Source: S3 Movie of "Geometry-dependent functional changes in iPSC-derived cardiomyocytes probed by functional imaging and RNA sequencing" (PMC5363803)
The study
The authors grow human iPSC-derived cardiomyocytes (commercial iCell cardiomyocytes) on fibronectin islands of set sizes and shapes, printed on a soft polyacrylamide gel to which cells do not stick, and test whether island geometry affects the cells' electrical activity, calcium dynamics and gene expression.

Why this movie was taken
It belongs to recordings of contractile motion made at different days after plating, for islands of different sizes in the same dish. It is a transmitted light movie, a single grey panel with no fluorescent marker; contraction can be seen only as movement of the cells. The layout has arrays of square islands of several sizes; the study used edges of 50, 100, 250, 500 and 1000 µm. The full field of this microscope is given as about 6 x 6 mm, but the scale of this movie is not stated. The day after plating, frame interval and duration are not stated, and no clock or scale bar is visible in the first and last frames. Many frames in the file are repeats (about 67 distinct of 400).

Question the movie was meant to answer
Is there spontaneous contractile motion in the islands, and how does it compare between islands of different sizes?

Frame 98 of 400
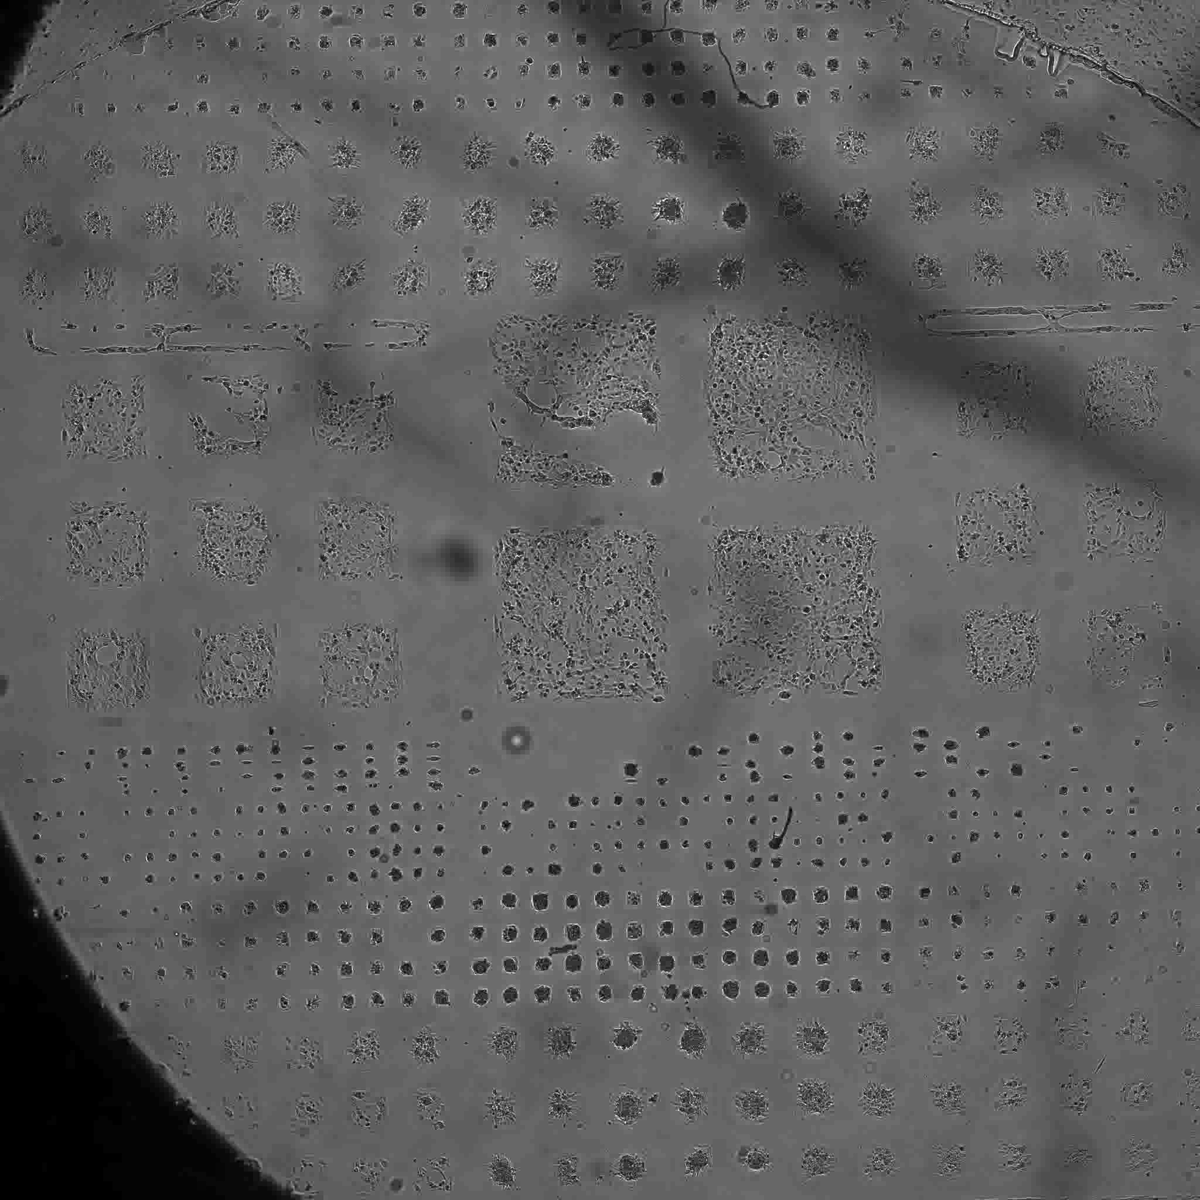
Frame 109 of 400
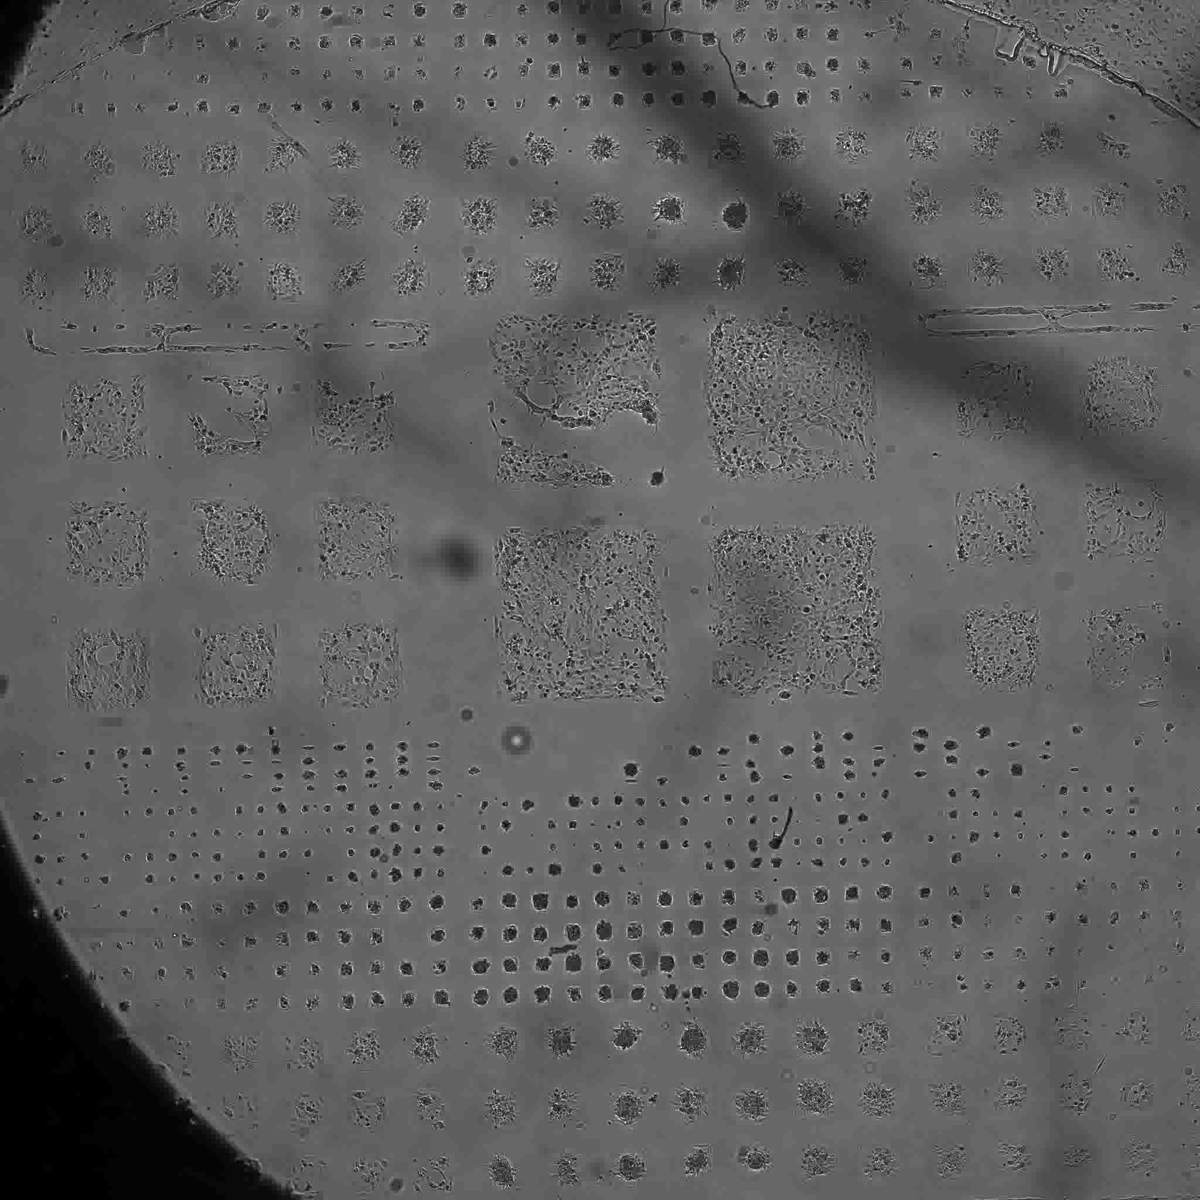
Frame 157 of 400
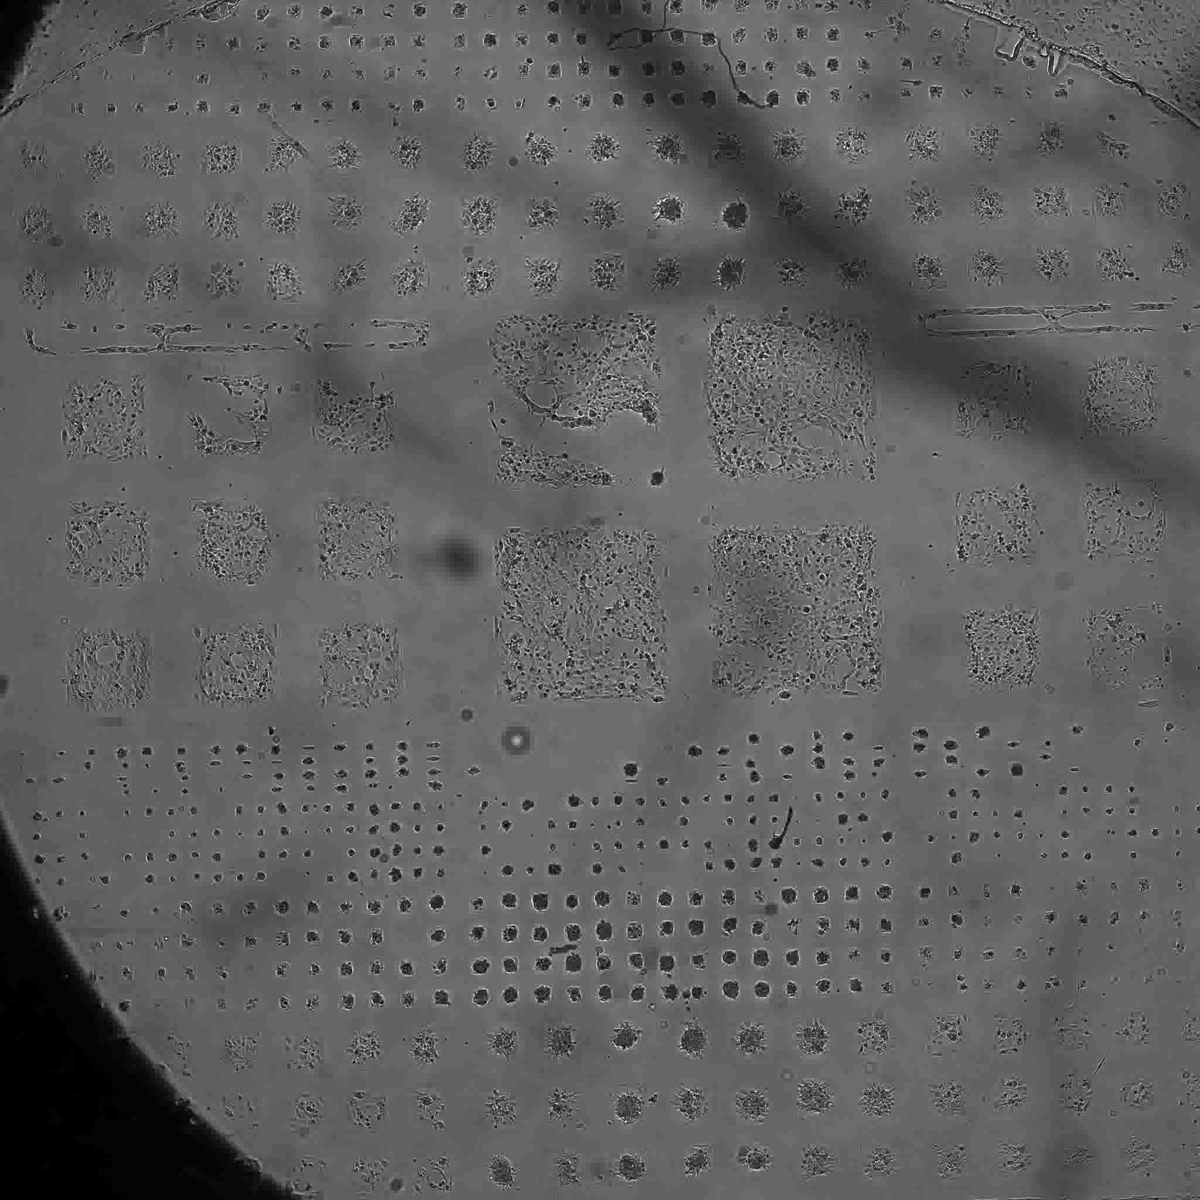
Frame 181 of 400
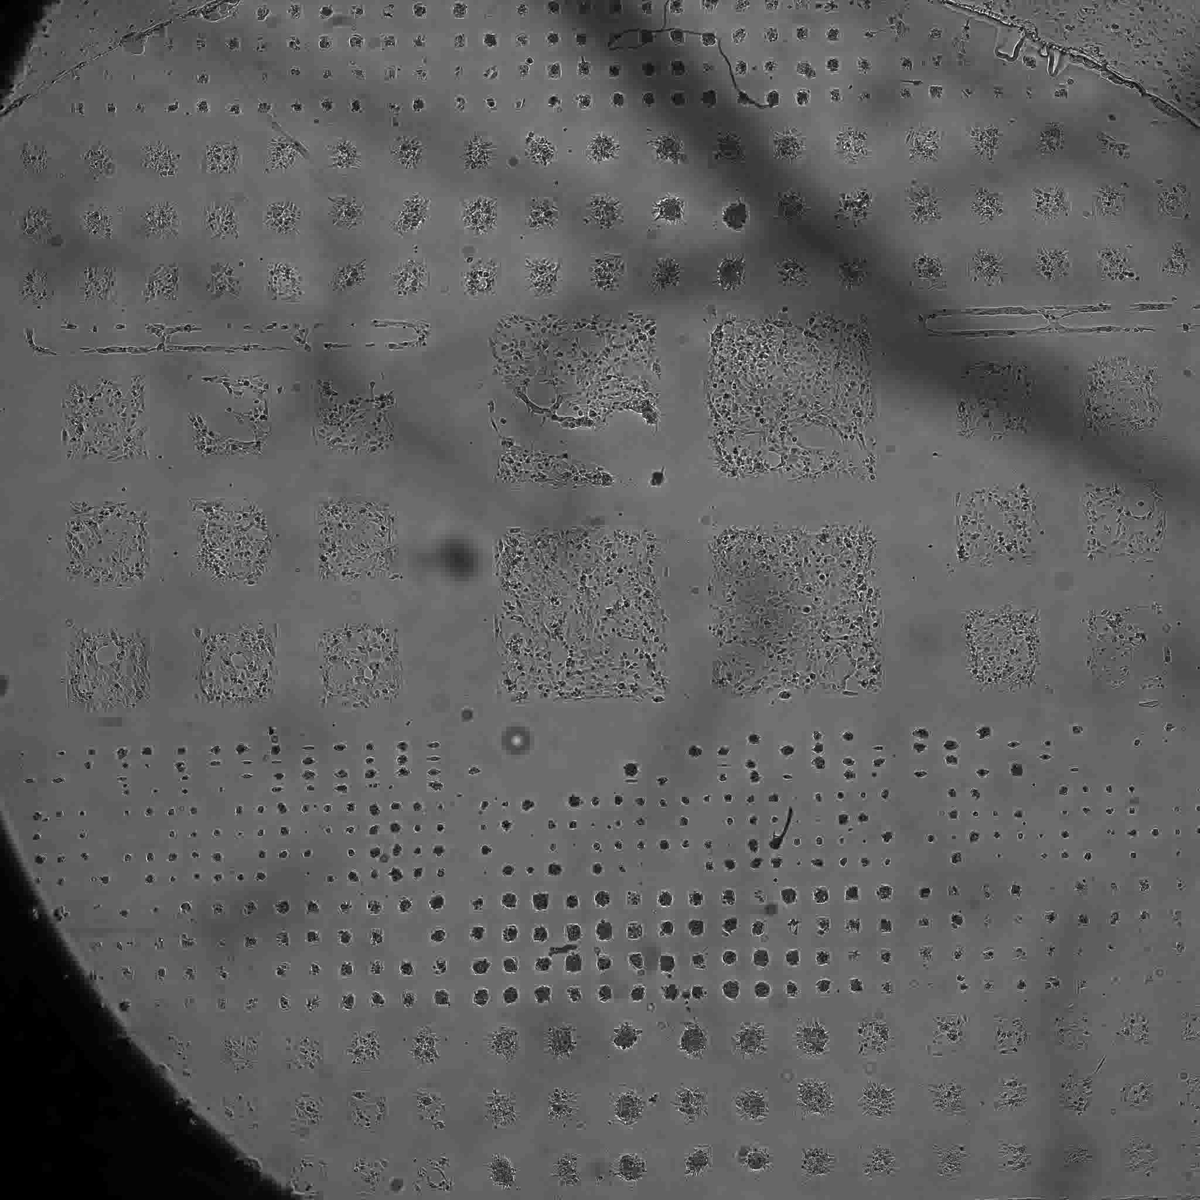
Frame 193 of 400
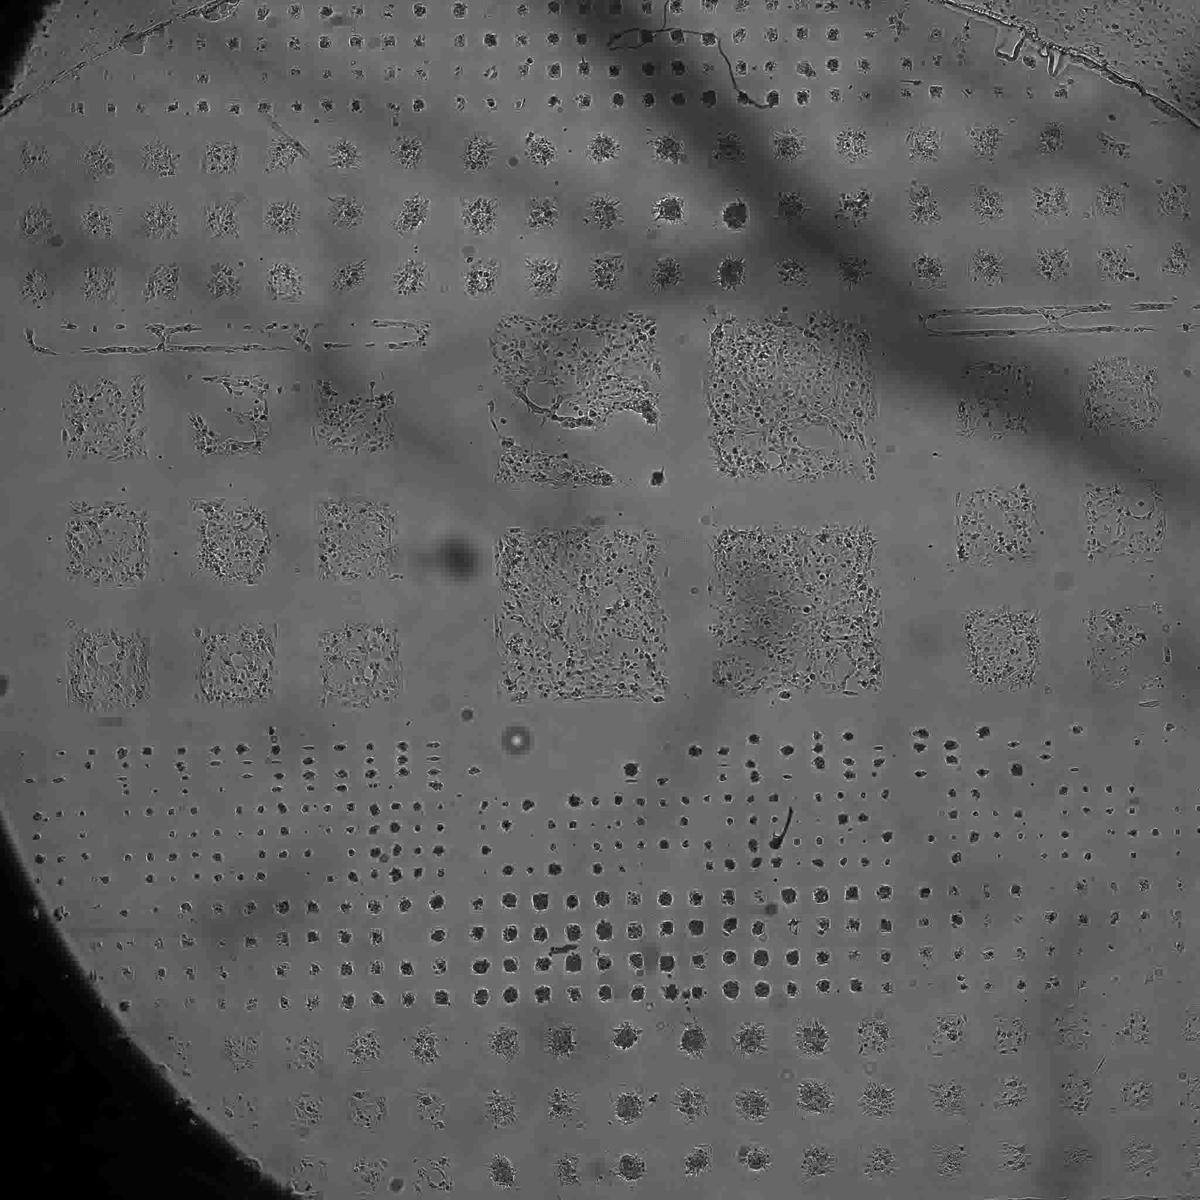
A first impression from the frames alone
Beat interval steps up between 250 and 500 µm, then levels off. Frame-by-frame tracking in the notes gave typical repeats of 40 to 60 frames for 250 µm heaps, and about 100 frames for both 500 and 1000 µm sheets, with overlap. A fourfold increase in area from 500 to 1000 µm adds almost nothing. Simple averaging over cell number, or electrical loading, might be expected to keep changing with area. A plateau suggests a length above which tissue behaves as bulk, or a switch in tissue form, since small islands are heaped and large ones are spread sheets. The mechanism is a guess, and the identification of sizes rests on relative scale.

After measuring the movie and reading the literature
Large heart-cell islands beat slower, already plotted
In this one dish, all measurable 500 and 1000 µm islands of human heart cells (12 and 4) beat at roughly half the typical rate of 250 µm islands, as the paper's supplementary figure already appears to plot, but 19 of 72 small islands were just as slow, so no critical length is established.

Islands of human heart-muscle cells contract spontaneously in this movie. Does the beat interval jump between 250 and 500 µm and then level off?

What could not be tested comes first. There is one dish, four 1000 µm islands, no cell counts and no stated culture day. Neither other movie has large squares. No mechanism was tested.

The observation holds for typical islands. Motion was measured between the compression jumps that occur every 12 frames. Median intervals are 38.5 frames at 100 µm (n=55), 44 at 250 (n=72), 102 at 500 (n=12) and 100.5 at 1000 (n=4). All 12 of the 500 µm and all 4 of the 1000 µm islands are slower than their nearest 250 µm neighbours, two of them barely. Synthetic trains of 40-120 frames are recovered, and slow 250 µm islands hide no visible alternate beat.

It is not a clean step. Nineteen of 72 islands at 250 µm are as slow as the 500 µm group. They include 17 of 41 spread islands but only 2 of 31 heaped ones, and 11 of 26 outer but 4 of 36 central. Yet spread 250 µm islands are still faster than spread 500 µm ones, so form as measured does not replace size.

Several measurements limit that lead. Darkness and position go together (-0.64), and darkness loses significance once position is allowed for (p=0.058). Neither factor matters at 100 µm, and at 500 µm position tends the other way (rho -0.54, p=0.07). Adjusting for distance from the centre would turn the plateau into a further 1.4-fold slowing, but other adjustments leave it flat. I therefore do not claim the plateau is false. Equally, a bulk length is not shown: many 250 µm islands already beat slowly, and the electrical wavelength given is 32 mm.

The source paper already holds the main result. It states that larger islands beat more slowly early and that the difference has gone by 12 days, citing this movie. S10 Fig shows two nearly coincident slow curves below three faster ones, with red intermediate at first. Its labels did not render; plotting order makes the slow pair 500 and 1000 µm. Fig 3a and S5 Fig show no such step at 14 days or in the sample voltage traces. An early day for this movie is inferred.

The nearest other opened paper, PMC8178324, shows clusters slowing when joined, without a size series.

Verdict: a real effect, already plotted. Left as new is a within-250 µm link to form or position, seen once.

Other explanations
1. Critical length between 250 and 500 µm, bulk above it (about 15%). For: 500 and 1000 µm overlap here and in S10 Fig. Against: 19 of 72 islands at 250 µm already beat in the 500 µm range; the action potential wavelength given, 32 mm, far exceeds every island.
2. The plateau is a layout accident (about 15%, lowered; compatible with the best explanation). In this dish 500 µm islands are outer and 1000 µm islands central. Adjusting for |x| gives 1000/500 = 1.41 (1.15-1.78), radial distance 1.33 (1.03-1.83). Against: signed x gives 0.99 (0.82-1.18), no adjustment 1.02 (0.87-1.19), darkness 1.11 (0.94-1.31); the slope is borrowed from 250 µm islands and is opposite among the 500 µm ones; n=4. Fibronectin in S1 Fig shows 500 µm blocks between 1000 µm blocks on the repeating stamp, so the outer/central split is not fixed for all dishes, and S10 Fig overlaps over several days.
3. Encoder pulse or missed alternate beats (<3%). Against; slow 250 µm islands have negative autocorrelation at half the interval.
4. Fastest-cell pacemaking (<5%): predicts faster large islands; the paper rejects it. Electrical loading by area was not tested here.

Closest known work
PMC5363803 (source, opened): nearest; same experiment and effect, plotted by size and day in S10 Fig. Left over as new: only the within-250 µm link of interval to heaping or position, in one dish.
PMC8178324 (opened): clusters beat more slowly than many isolated cells; two joined clusters slow further (1.97 and 1.21 s become 2.49 s). Same direction; no printed size series.
PMC5684290 (opened): model and cell pairs; the steadier cell tends to set the rhythm, fluctuation falls by about 10 cells; concerns variability, not mean interval with area.
PMC10143097 and PMC10428620 (opened, keyword passages only): clusters vs sheets under drugs; 100 µm pads of one size. No size-rate curve seen.
PMC8313529 (abstract only): compressing spheroids raises beat frequency.

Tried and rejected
Encoder locking and missed alternate beats: rejected. First-component signal after phase-median subtraction: agrees by eye for many islands but keeps 12-frame steps and drift. Layout explanation of the plateau: weakened, since it depends on how position is coded and the 500 µm islands run the other way. Heaping as independent cause: not established. Two slow 'heaped' islands, S49 and S51, appear to lie in shadow, so darkness misclassifies some (a check picture). A check failed on syntax; rerun as a check. No conversion to seconds.

